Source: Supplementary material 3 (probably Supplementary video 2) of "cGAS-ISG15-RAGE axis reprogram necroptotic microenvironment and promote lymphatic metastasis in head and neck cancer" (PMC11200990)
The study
The authors induce necroptosis, a regulated form of necrotic cell death, in human head and neck squamous carcinoma cells and study what the dying cells make and release, and how this affects neighbouring tumour cells.

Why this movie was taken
To follow a reporter for the protein ISG15 in living cells. SCC25 cells stably carry a lentiviral construct in which the ISG15 promoter (including its interferon-sensitive response element) drives an mCherry-ISG15 fusion protein; mCherry signal would report fusion protein made from that promoter. Cells are treated with TSZ (TNF-alpha + Smac mimetic + the pan-caspase inhibitor zVAD-fmk) to induce necroptosis, and imaged continuously on an Operetta CLS system. Single panel: the first and last frames look like greyscale transmitted light, with little or no obvious red. No clock, scale bar or label is visible; frame interval and duration are not stated. Two videos share the same caption, which cites Fig. 6J, but the text and legend point to Fig. 6L; how the two videos differ is not stated.

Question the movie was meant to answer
How do cell shape and the mCherry-ISG15 signal behave over time after TSZ treatment?

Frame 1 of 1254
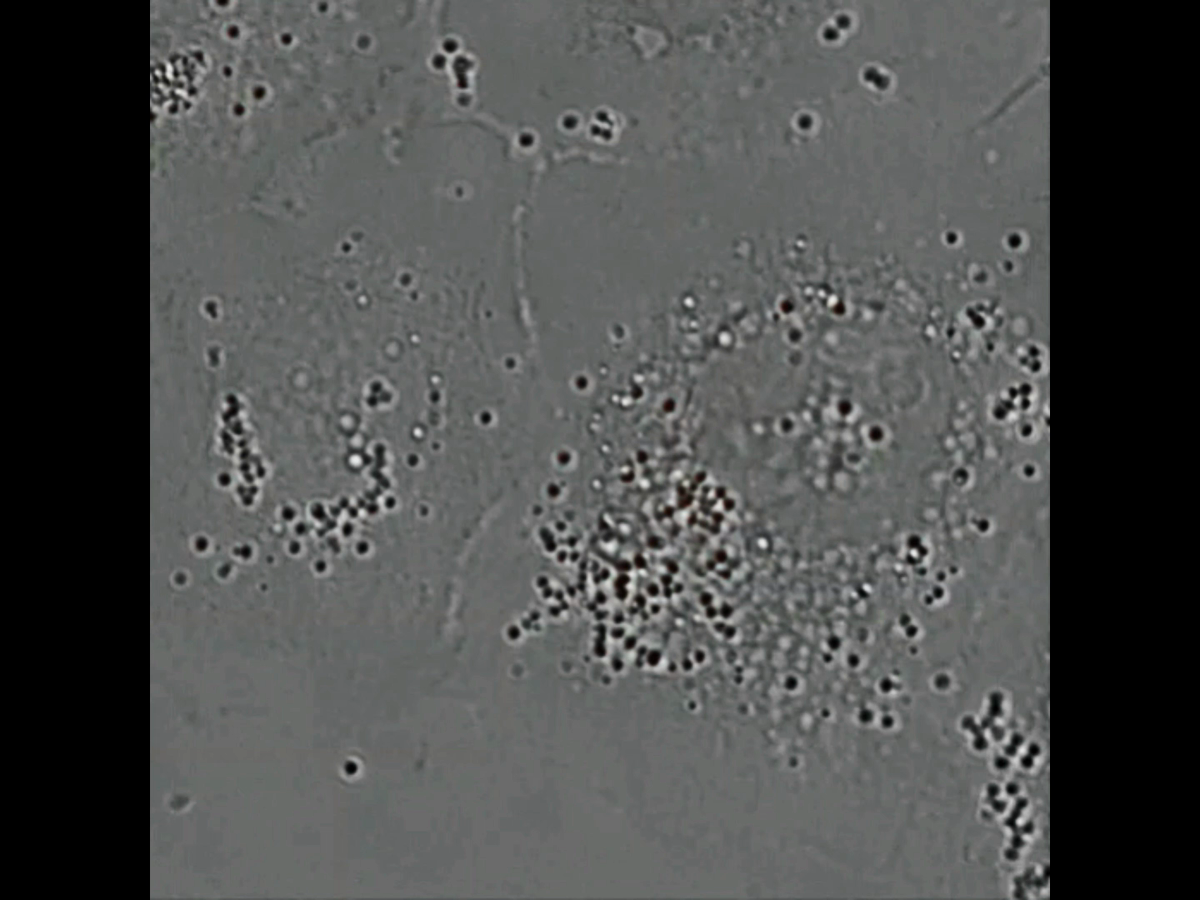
These are SCC25 squamous carcinoma cells, flat epithelial cells spread against their neighbours, and the experiment asks whether they make ISG15 as they are pushed into necroptosis. ISG15 is a ubiquitin-like protein that can be conjugated to other proteins or released; its promoter responds to interferon-activated STAT complexes and to IRFs. In TSZ, TNF-alpha engages its receptor, the Smac mimetic removes the cIAPs that restrain RIPK1, and zVAD blocks caspase-8. From other work, RIPK1 and RIPK3 then activate MLKL, which permeabilises the plasma membrane, so cells swell and burst.

Here the cells still look pre-lytic: they lie flat, thin ridges mark probable cell-cell borders, and no ballooning is visible. The largest cell keeps a smooth oval region, probably its nucleus, with vesicles and granules over or within it and crowded around it. The dense round bodies clustered on one side are probably lipid droplets or lysosome-related organelles; paler vesicles fill the adjoining cytoplasm. Whether this granularity is normal or an early stress response cannot be told from one frame.

The mCherry-ISG15 signal is at most a trace on some perinuclear granules. That could be basal fusion protein, perhaps in lysosomes, where mCherry resists degradation, or merely autofluorescence or a colour-processing effect.

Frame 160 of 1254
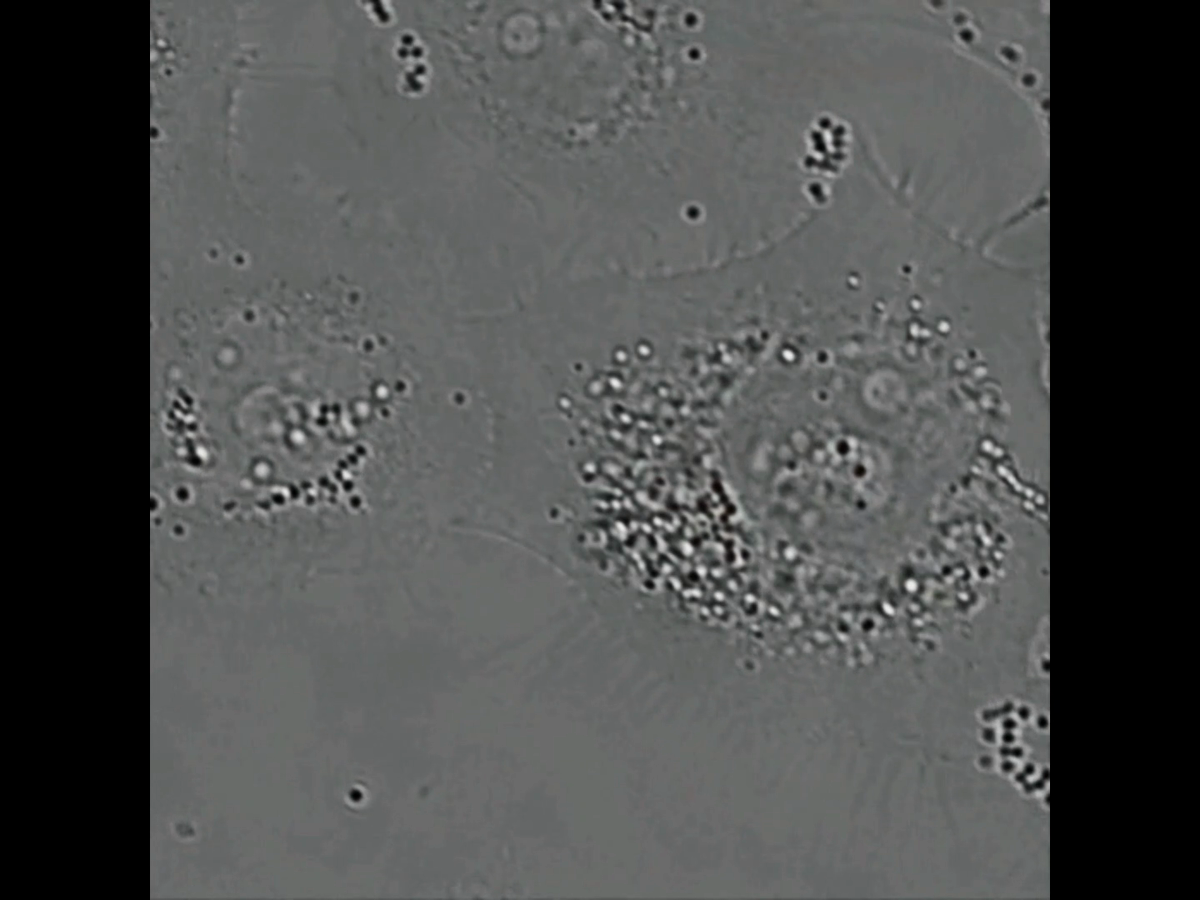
The large SCC25 cell is drawing in its spread cytoplasm while staying intact. Its granules, at first scattered well beyond the nucleus, gather into a compact perinuclear collar. Ribbed borders appear on two opposite sides of it and then shift progressively toward its centre. The ribs could be retraction fibres left as actomyosin contraction pulls the cell's edge inward, or folds in the lamellae of neighbours spreading against it; the granule compaction favours at least some contraction. Many collar granules now look bright rather than dark, while those over the nucleus stay dark. This could mean the perinuclear cytoplasm has thickened, though a focus change may contribute.

The cell has not ballooned, and its nuclear outline persists with a clearer round body inside, probably a nucleolus. It therefore shows no sign of MLKL-type lysis; contraction may be an early TSZ response or ordinary motility. The faint perinuclear mCherry trace weakens rather than grows, so these frames give no evidence of ISG15 induction.

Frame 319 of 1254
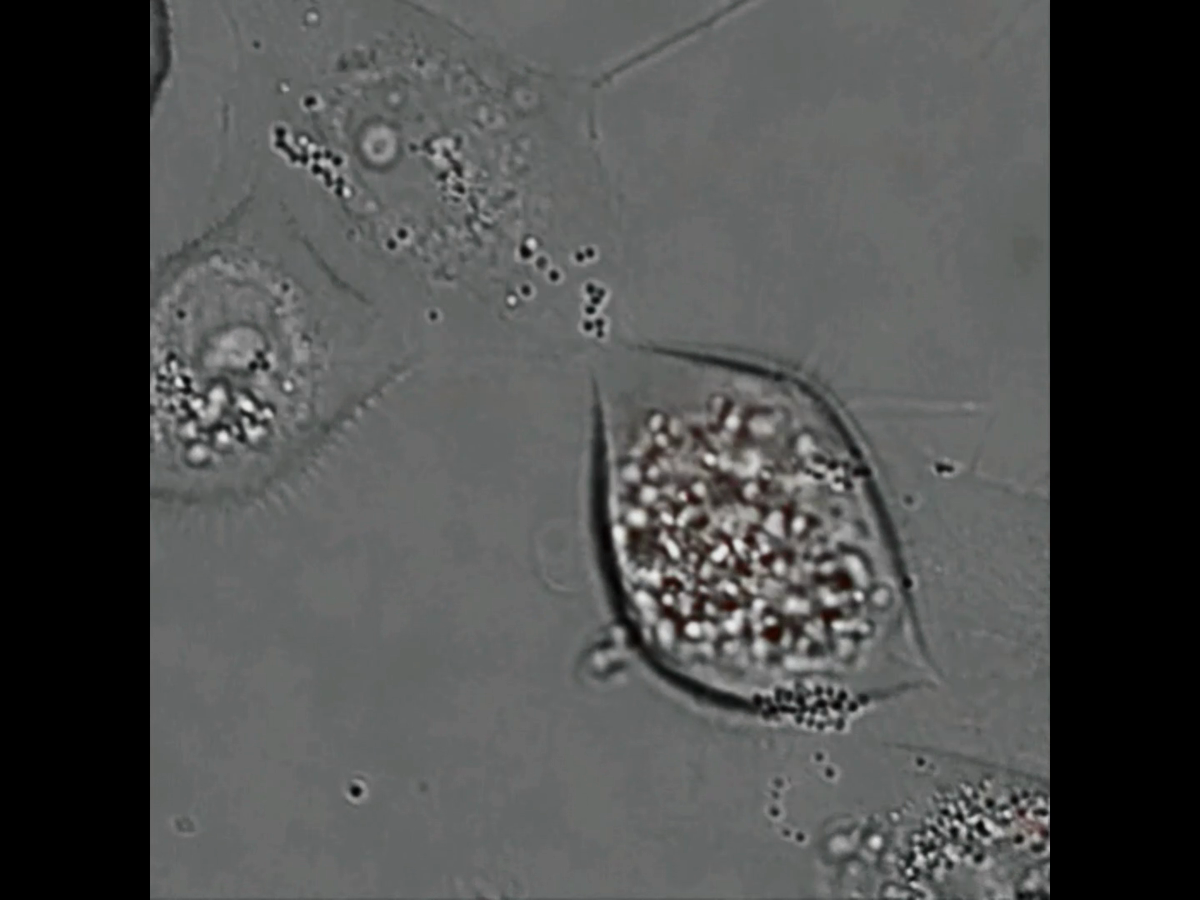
The SCC25 cell is now losing its spread form and rounding up, probably because actomyosin contraction is outpacing its grip on the substrate. Retraction begins slowly, then accelerates: the lamella withdraws, leaving fine fibres beyond the receding edge, which supports the earlier contraction reading. A tapered tail forms and is pulled in, leaving a lemon-shaped body with dark refractile margins, as expected of a thicker cell. Granules crowd over the nucleus until its outline can no longer be made out.

A small vesicle cluster persists at one margin, possibly blebs, but the cell has contracted without ballooning, so lysis is not evident. This could be pre-lytic detachment; mitotic rounding is also possible, though no chromosomes are visible. Nearby cells stay flat with visible nucleoli.

The reddish mCherry-channel signal spreads between the granules as the cell compacts. This may be new mCherry-ISG15, but thickening alone would concentrate existing fusion protein or autofluorescence, so promoter induction remains unproven.

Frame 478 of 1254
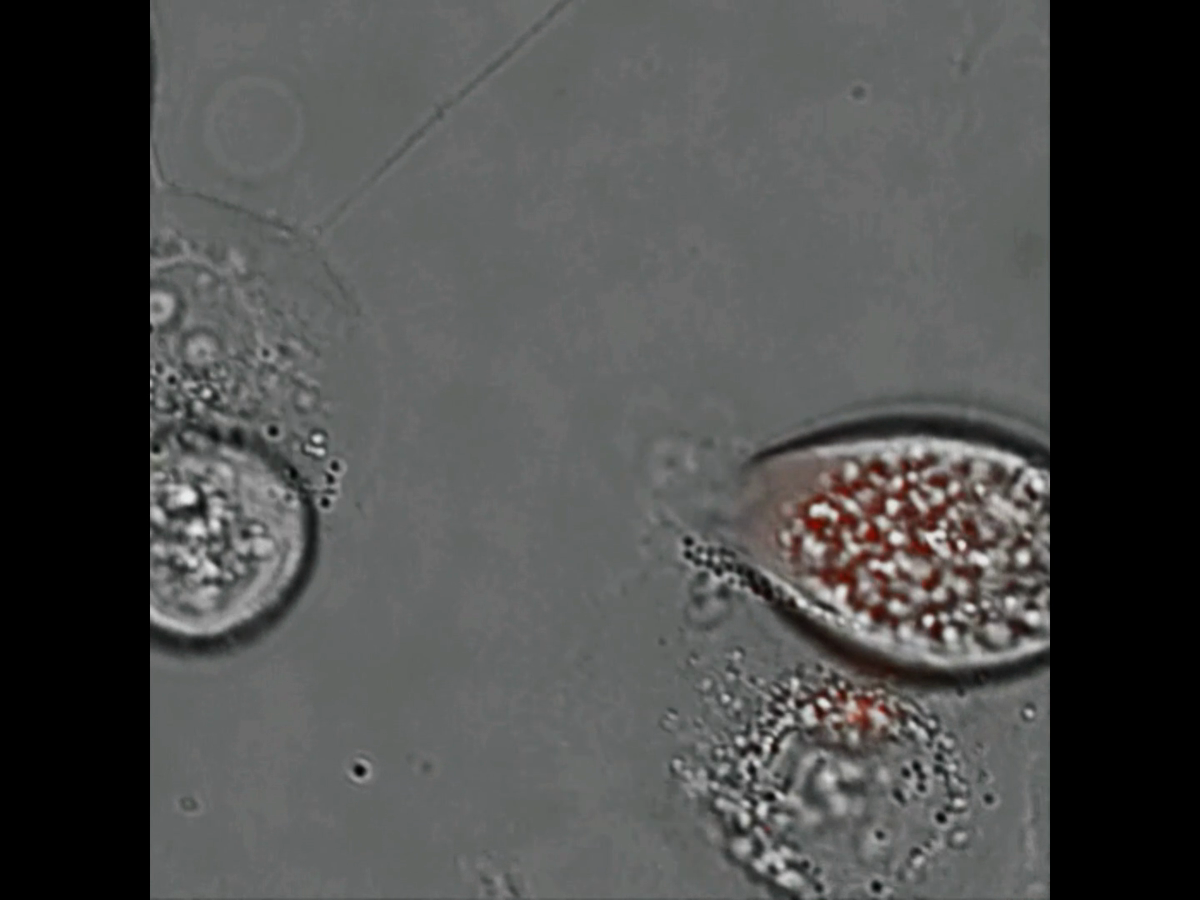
The rounded SCC25 cell is still mechanically active and intact. It pulls in its last tapered corners, becomes nearly spherical, then stretches into a spindle and shifts away from its trailing tip, where dark granules and a few vesicles lag behind. Re-elongation without division makes mitotic rounding less likely and suggests renewed, polarised contractility and adhesion, not terminal detachment. The flat neighbour with ribbed edges also rounds up, so loss of spreading is shared, perhaps a TSZ response; neither cell lyses.

The mCherry-ISG15 signal rises more than threefold while this cell becomes spherical, then levels off and dips slightly as the spindle forms. It fills the spaces between bright vesicles and faintly reaches the granule-free cytoplasm at the trailing end, as a soluble cytosolic protein excluded from organelles would. Because the rise coincides with rounding, thickening may contribute. Yet the other rounded cell shows almost none, so shape alone does not explain it and promoter activation in some cells is more plausible. A flatter neighbour glides in beside it with a compact juxtanuclear signal, strongest soon after it arrives, possibly in lysosomes or Golgi, though autofluorescence remains possible.

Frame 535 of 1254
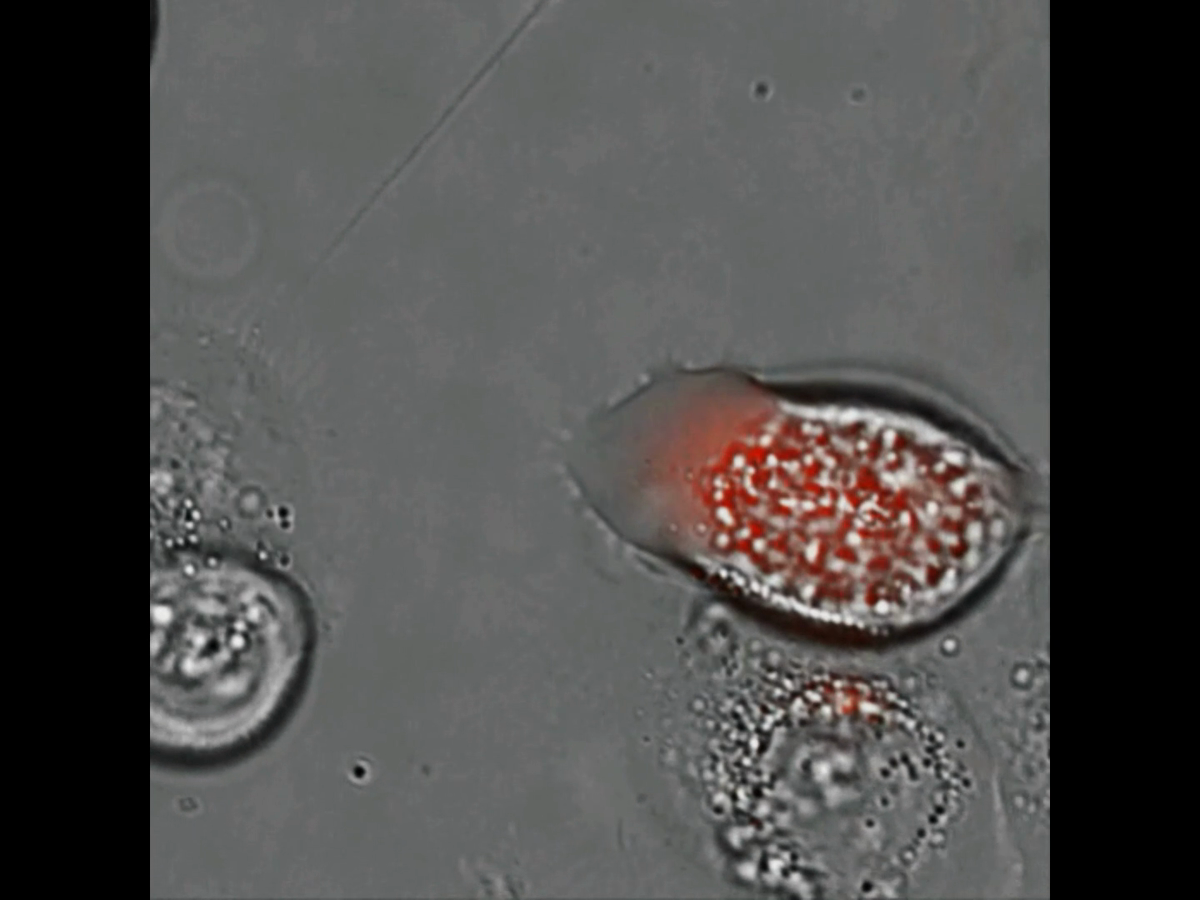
The SCC25 spindle cell is repolarising and crawling, so it still has the energy and cytoskeletal control that lysis would abolish. The end I called trailing becomes the front. A small ruffled protrusion, probably driven by actin polymerisation, widens into a broad, angular, organelle-free lamella, and the granule-packed body follows while the opposite end narrows to a tail. A necroptotic balloon would more likely be round and clear, with the body losing its refractile margins; here they persist.

The mCherry-ISG15 signal climbs steadily between the vesicles and reaches well into the lamella base. The rise occurs while the cell spreads forward rather than compacting, which strengthens the case for new fusion protein, consistent with promoter activation. The fading toward the front probably reflects thinning cytoplasm. Retention of this diffuse signal argues against gross membrane rupture.

The flat neighbour's juxtanuclear signal stays compact without a sustained rise, and the other rounded cell drifts but remains essentially negative, so the response differs between cells.

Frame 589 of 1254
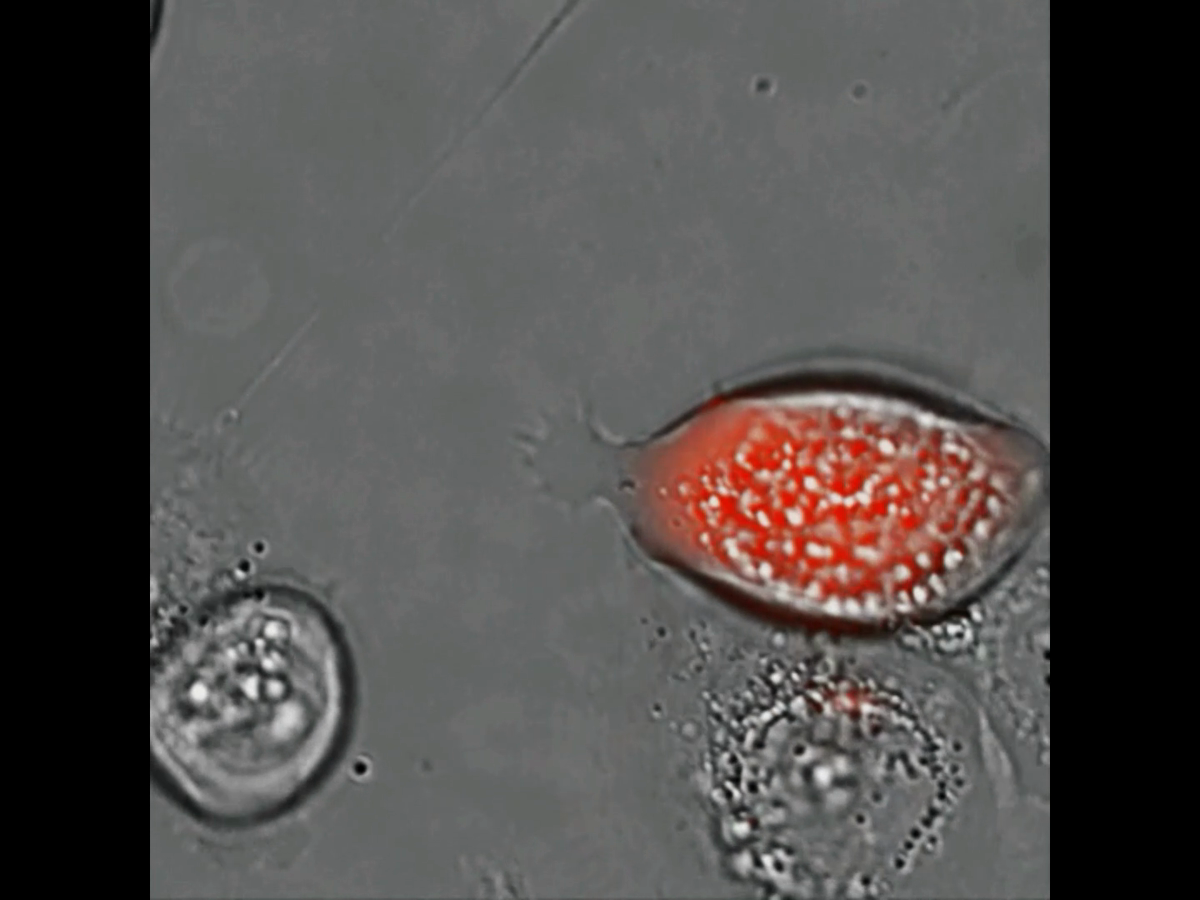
The SCC25 spindle cell keeps accumulating mCherry-ISG15 while its front loses ground. The broad lamella narrows stepwise to a thin neck ending in a small spiky fan, probably filopodia or retraction fibres still gripping the substrate, while the granule-packed body draws back and its opposite end broadens. Contraction now seems to outweigh actin-driven protrusion at this end, so the forward crawl I described was short-lived.

Signal roughly doubles, fairly steadily, between the vesicles and in the organelle-poor cytoplasm at the neck, remaining weaker toward the opposite end. The granular body changes little in size and so thin a lamella would return little cytoplasm, so continued fusion-protein synthesis explains this better than concentration alone, though cell thickness still affects brightness. The signal lags transcription because mCherry must be translated and mature.

Refractile margins and retained diffuse signal again argue against gross membrane rupture. The other rounded cell becomes more oval and stays essentially negative; the flat neighbour's juxtanuclear signal declines as the bright cell's climbs.

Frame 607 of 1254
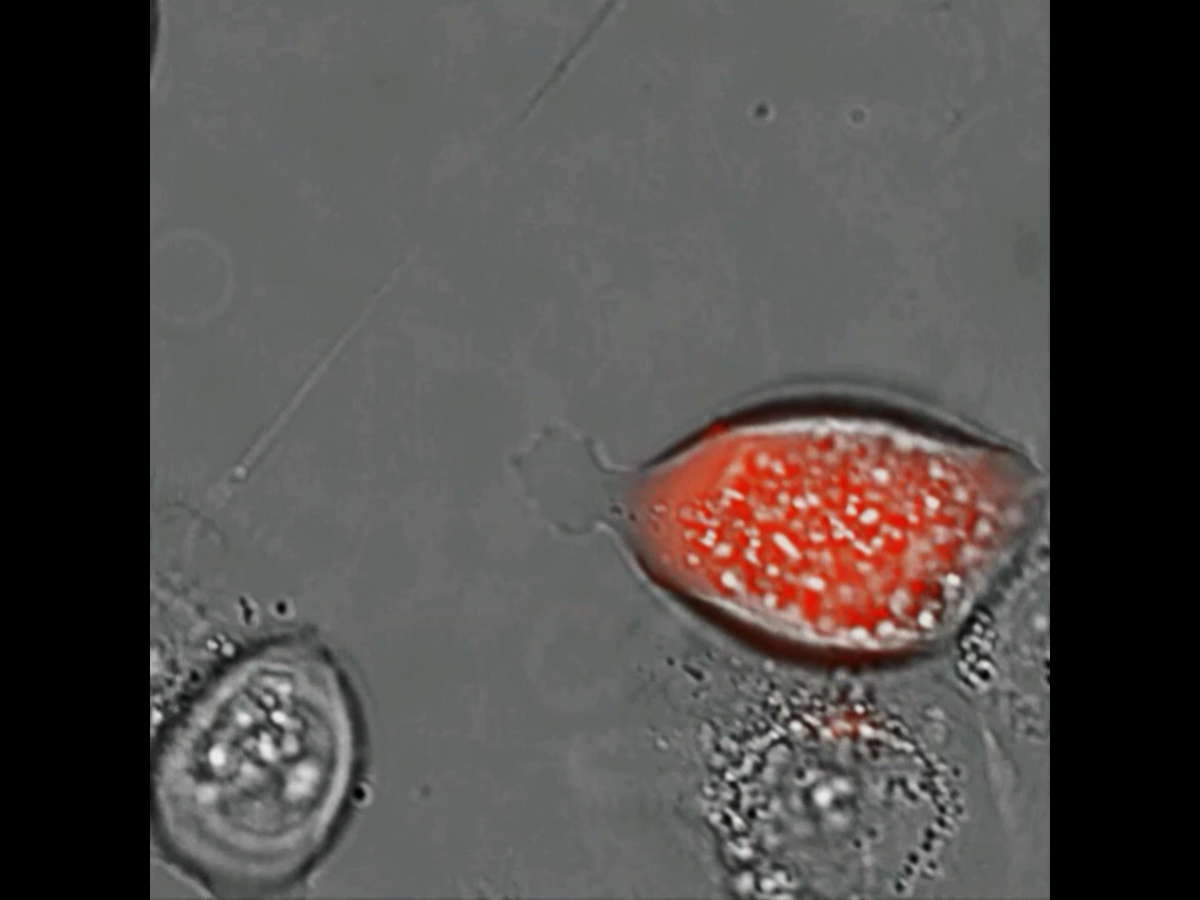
The SCC25 spindle cell goes on filling with mCherry-ISG15 while its shape nearly holds. The earlier weakness toward the end opposite the neck is fading: signal now reaches between the vesicles almost to that tip, and the vesicle-poor cytoplasm near the neck brightens slightly. With the body roughly the same size, this fits continued synthesis of a fusion protein that diffuses through the cytosol, although a redistribution of thickness within the cell could contribute to the evening-out.

Retraction of the front has paused. The small fan beyond the neck exchanges its spikes for a scalloped, rounded edge, probably as thin actin-driven membrane fills in between filopodia or fibres. The vesicles keep rearranging, and the refractile margins persist, so the cell still looks active and unlysed.

The other rounded cell becomes teardrop-shaped and shifts away from its cluster of dark granules, showing a thin, flat extension at its far end, which suggests renewed adhesion; it remains essentially negative. The flat neighbour's juxtanuclear signal does not rise, so the strong reporter response is still confined to one visible cell.

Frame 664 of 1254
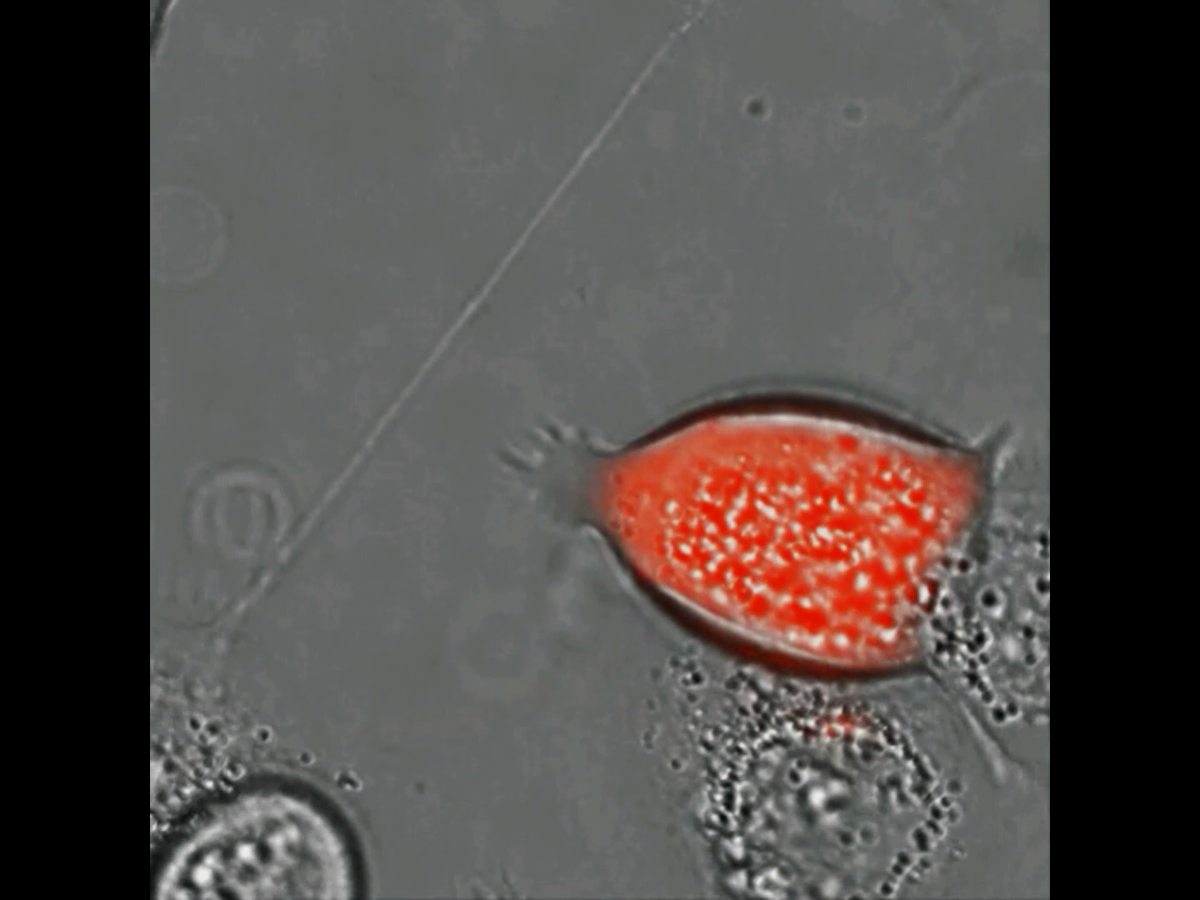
The SCC25 spindle cell is hauling its body toward the small fan while mCherry-ISG15 continues to accumulate. The fan holds its place and grows spiky again, the neck shortens and fills in, and the opposite tip withdraws, leaving a blunt rear with a short spike, probably a retraction fibre. The fan thus seems to be a working adhesion that actomyosin pulls against. Granule-rich cytoplasm of the adjacent cell comes into clearer view as the rear pulls away.

The signal now fills the blunt rear almost as strongly as the centre, and the vesicle-poor cytoplasm near the neck brightens too. The body shortens only slightly, so continued synthesis still fits better than concentration alone, though rear contraction may thicken that end. Dark refractile margins and retained signal still argue against lysis.

The flat neighbour is becoming still inside: its granules, which rearranged freely when it arrived, now hold nearly the same pattern. Such arrest suggests failing energy supply or transport, so this cell may be dying without a diffuse reporter rise; its membrane state is not reported. The other rounded cell loses its teardrop point, rounds up and moves partly out of view, so its re-adhesion was brief; it stays negative.

